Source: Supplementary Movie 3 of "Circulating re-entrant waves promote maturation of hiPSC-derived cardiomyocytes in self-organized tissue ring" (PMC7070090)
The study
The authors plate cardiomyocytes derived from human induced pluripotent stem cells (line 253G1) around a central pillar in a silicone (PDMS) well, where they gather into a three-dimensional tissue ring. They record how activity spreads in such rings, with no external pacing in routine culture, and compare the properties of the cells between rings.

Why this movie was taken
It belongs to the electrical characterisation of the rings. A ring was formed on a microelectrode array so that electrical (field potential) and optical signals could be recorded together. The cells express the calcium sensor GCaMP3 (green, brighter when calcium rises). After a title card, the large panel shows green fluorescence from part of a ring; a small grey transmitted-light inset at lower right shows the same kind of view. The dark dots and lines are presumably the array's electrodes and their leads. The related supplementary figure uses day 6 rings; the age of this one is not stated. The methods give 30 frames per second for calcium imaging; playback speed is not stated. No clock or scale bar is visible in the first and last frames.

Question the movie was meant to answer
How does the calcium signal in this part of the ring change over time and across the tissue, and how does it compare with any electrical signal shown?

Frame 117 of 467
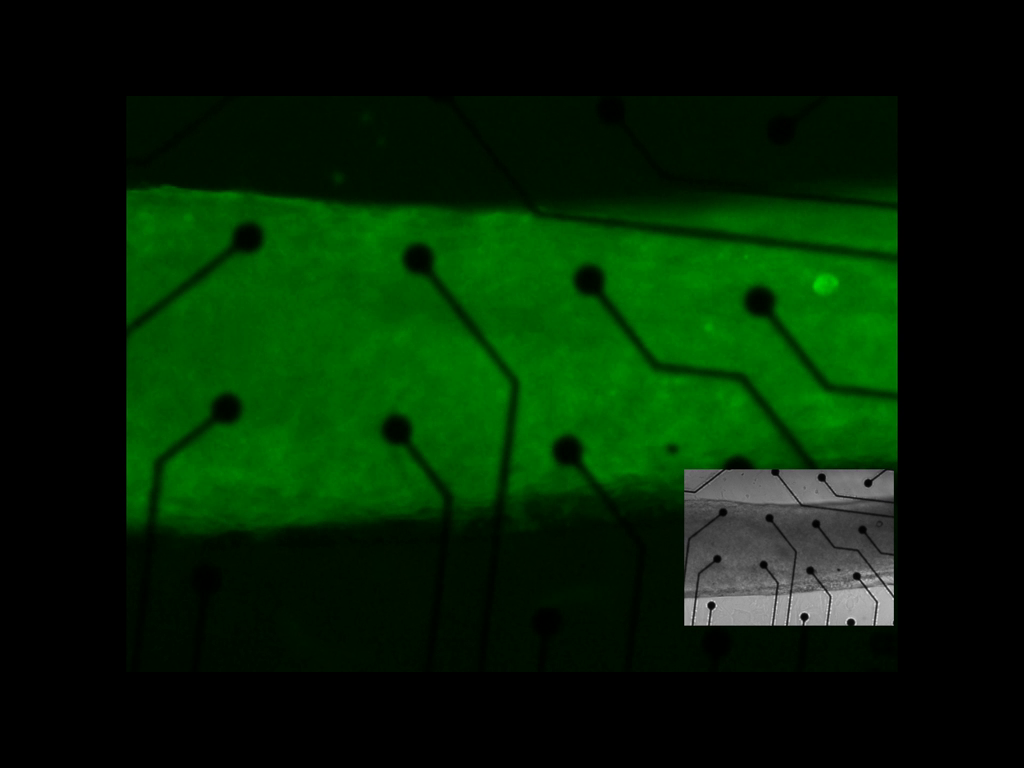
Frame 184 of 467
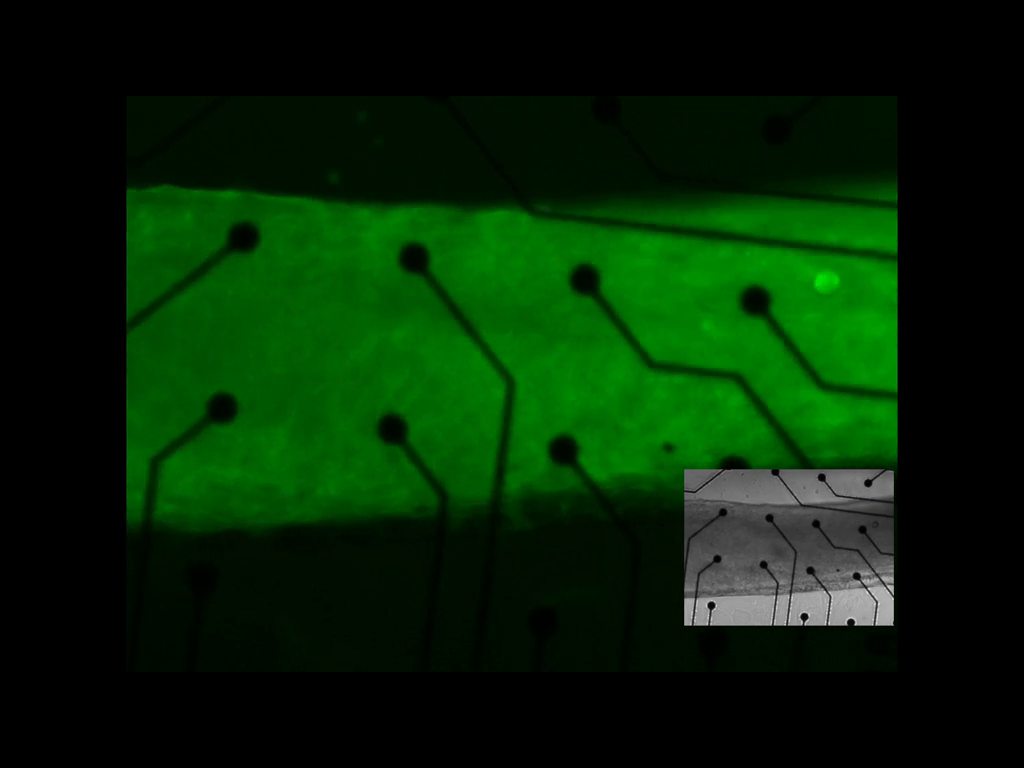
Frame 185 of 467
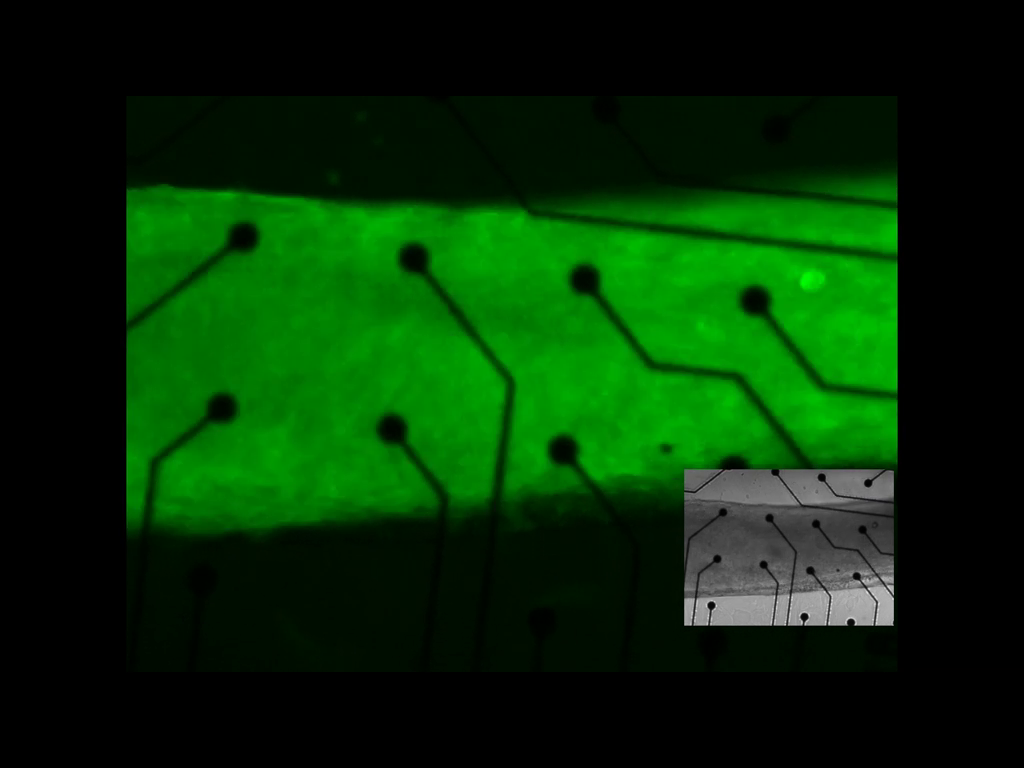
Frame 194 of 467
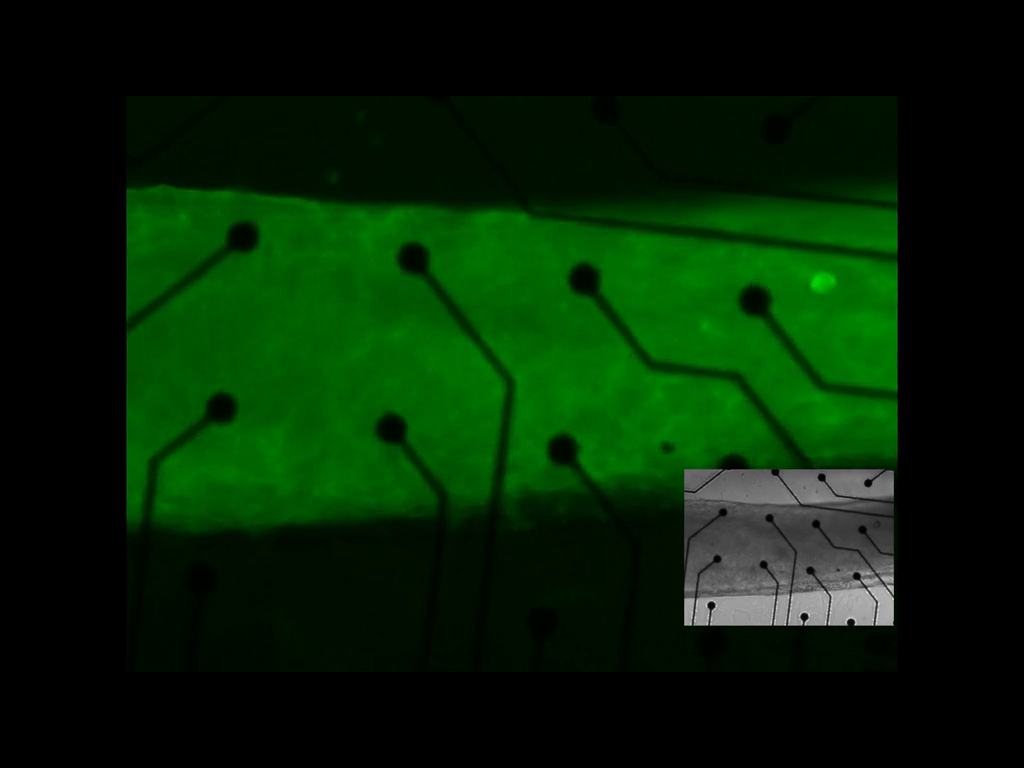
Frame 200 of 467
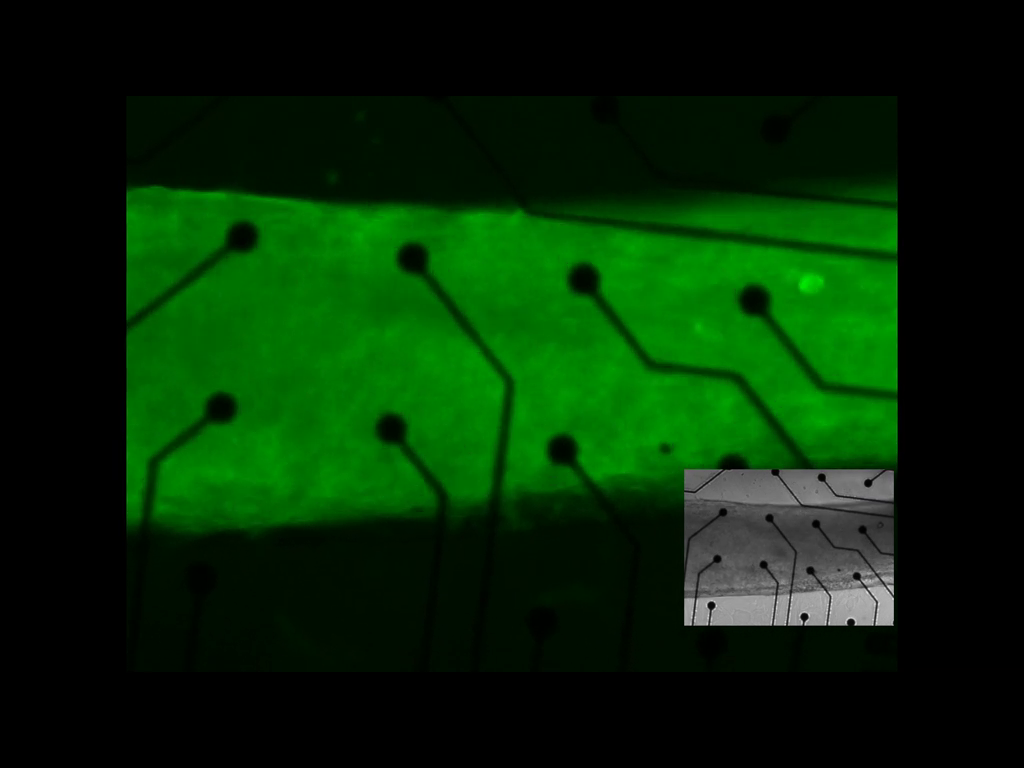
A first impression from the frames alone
The distance between two markers suggests real pre-stretch followed by roughly a tenth shortening. Seen in frames: the lengthwise separation of the two markers reads about 143-145 close-up units when relaxed (frames 117, 183, 368, 398, 442, 454), about 145-148 at the start of the upstroke (frames 184, 260, 281, 369), and about 130 when contracted (frames 133, 306). The notes inferred stretch mainly from both markers moving right; a growing separation is more direct, because bodily shift alone would leave it unchanged. The increase of about 1-3 units is close to my reading error, while the shortening of about 9-10% is well above it. Inference: earlier-contracting tissue stretches tissue not yet shortening on every beat, so the ring's cells see a brief stretch just before contraction. This could raise force or engage stretch-sensitive channels, and might differ between rings with and without a circulating wave.

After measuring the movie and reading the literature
Marker separation is mostly shear, little true stretch
In one beating ring of human heart muscle, two bright marks moved about 3% apart just before contraction in 27 of 27 measurable beats and then roughly 8% closer, but probably more than half of this arises because one edge of the tissue moves further than the middle, leaving a true lengthwise stretch of about 0 to 1.6%.

What could not be tested comes first: contraction was not blocked, depth was not resolved, and only one ring could be measured, because the other movies opened lack usable marks; a single mark in Movie 6 did not match in timing.

Each beat in this ring begins with the tissue moving towards the oncoming wave. Calcium rises from right to left; just before it arrives the tissue moves right, then swings left as it contracts. The first reader took the distance between two bright marks as showing a true stretch followed by about a tenth shortening.

The changing distance is real. After removing duplicated frames and setting phase from fixed calcium areas, the marks are 114.45 px apart at rest and 117.90 px early in the upstroke, a 3.0% rise in 27 of 27 measurable beats, against a scatter at rest of 0.5 px. It starts just before local calcium rises. In the phase-averaged movie they then come 8-9% closer. Stage drift is smooth and cannot do this.

The reading as lengthwise strain is weaker. The marks are also 43 px apart across the ring, and movement varies steeply that way: the upper margin moves about +7 then -21 px, tissue beside the spot +3.5 then -12 px. Upper texture compared with the spot almost directly below it shows the same change with hardly any lengthwise distance. A local fit gives +0.3% lengthwise (not distinguishable from zero) and then -2.6%, against -4.6% and +14.5% across; synthetic stretch and shear were recovered correctly.

Some results pull the other way. Upper patches compared with the round body show almost no change (+0.3%, -0.2%), but they lie slightly higher, which can hide about 1% of stretch, and one does not close well. Including the body raises the stretch to +0.8%. The right half of the upper band lengthens 1.65%, enough for about half of the rise, and mid-height pairs shorten by 1-4%. So across-ring difference is probably, not certainly, the larger part.

A small true stretch appears to survive: the upper band lengthens 0.8%, first at the right and later at the left, as a travelling pre-stretch should; middle and lower bands show 0.2% or less. Shadows of the fixed leads could bias values this small.

The observation is confirmed; its size as strain is not; a pull before contraction is partly supported. The paper does not report motion in its text or in the figure of this experiment. Early stretch of late-activated muscle is established in hearts. Depth-resolved tracking with and without blebbistatin, in rings with and without a wave, would settle it.

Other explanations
1. The separation is all lengthwise strain (3% stretch, 9% shortening): 0.07. For: robust in 27 of 27 beats. Against: topTex-spot pair and gradients.
2. Lengthwise strain is the larger part but not all: 0.15. For: upper right band +1.65% and -5.6%; +0.80% with the body included. Against: local fit without the body +0.34%, interval including zero.
3. Depth effect: upper texture and body lie at another depth and slide past the spot, rather than shear in one plane: 0.35 as the form of the across-ring difference. One focal plane cannot separate these; either way the pair is not a lengthwise gauge.
4. Slow re-lengthening in relaxation only: 0.1. A creep exists, but a faster step starts near phase -0.03.
5. Focus, brightness or electrode-shadow bias: 0.05 for the marker rise; 0.25 for the 0.2-0.8% texture strains.
6. Drift, duplicated frames or scaling: below 0.02.

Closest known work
Nearest: PMC10250274 (opened by passages): in hearts activated out of step, segments show an early systolic positive strain peak before shortening, later in later-activated regions. Same: brief lengthening before shortening, ordered by activation. Differs: patient ventricles by echo. Left as new: the setting (a self-organised human stem-cell ring with a circulating wave) and the across-ring difference in movement.
PMC3602082 (opened by passages): model of stretch-activated currents and spiral waves in contracting tissue; simulation.
PMC5583397 (title and abstract opening only): optical flow separates active contractility from passive deformation in cardiomyocyte cultures; no ring in what I read.
PMC7031392 (opened by passages): same group's ring waves; electrical modelling, no strain in the passages read.
PMC13628578 (opened by passages): displacement and travelling waves in stem-cell heart tissue chips; no pre-stretch in the passages read.

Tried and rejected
Not run: matched-height pairs per beat; corrected pair strain with measured rather than fitted across-gradient; source data workbook. Spot fit at peak calcium fails in single frames. Patches midR and spot2 closed poorly (2-7 px) and darkTop by about 4 px, so all get reduced weight. The dark dot at (673, 449) was not used. Which margin faces the pillar: not determined. Movie 6 mark: inconclusive, timing did not match. Playback speed is unstated, so phases are in cycles. Searches on ring mechanics returned no report of it.

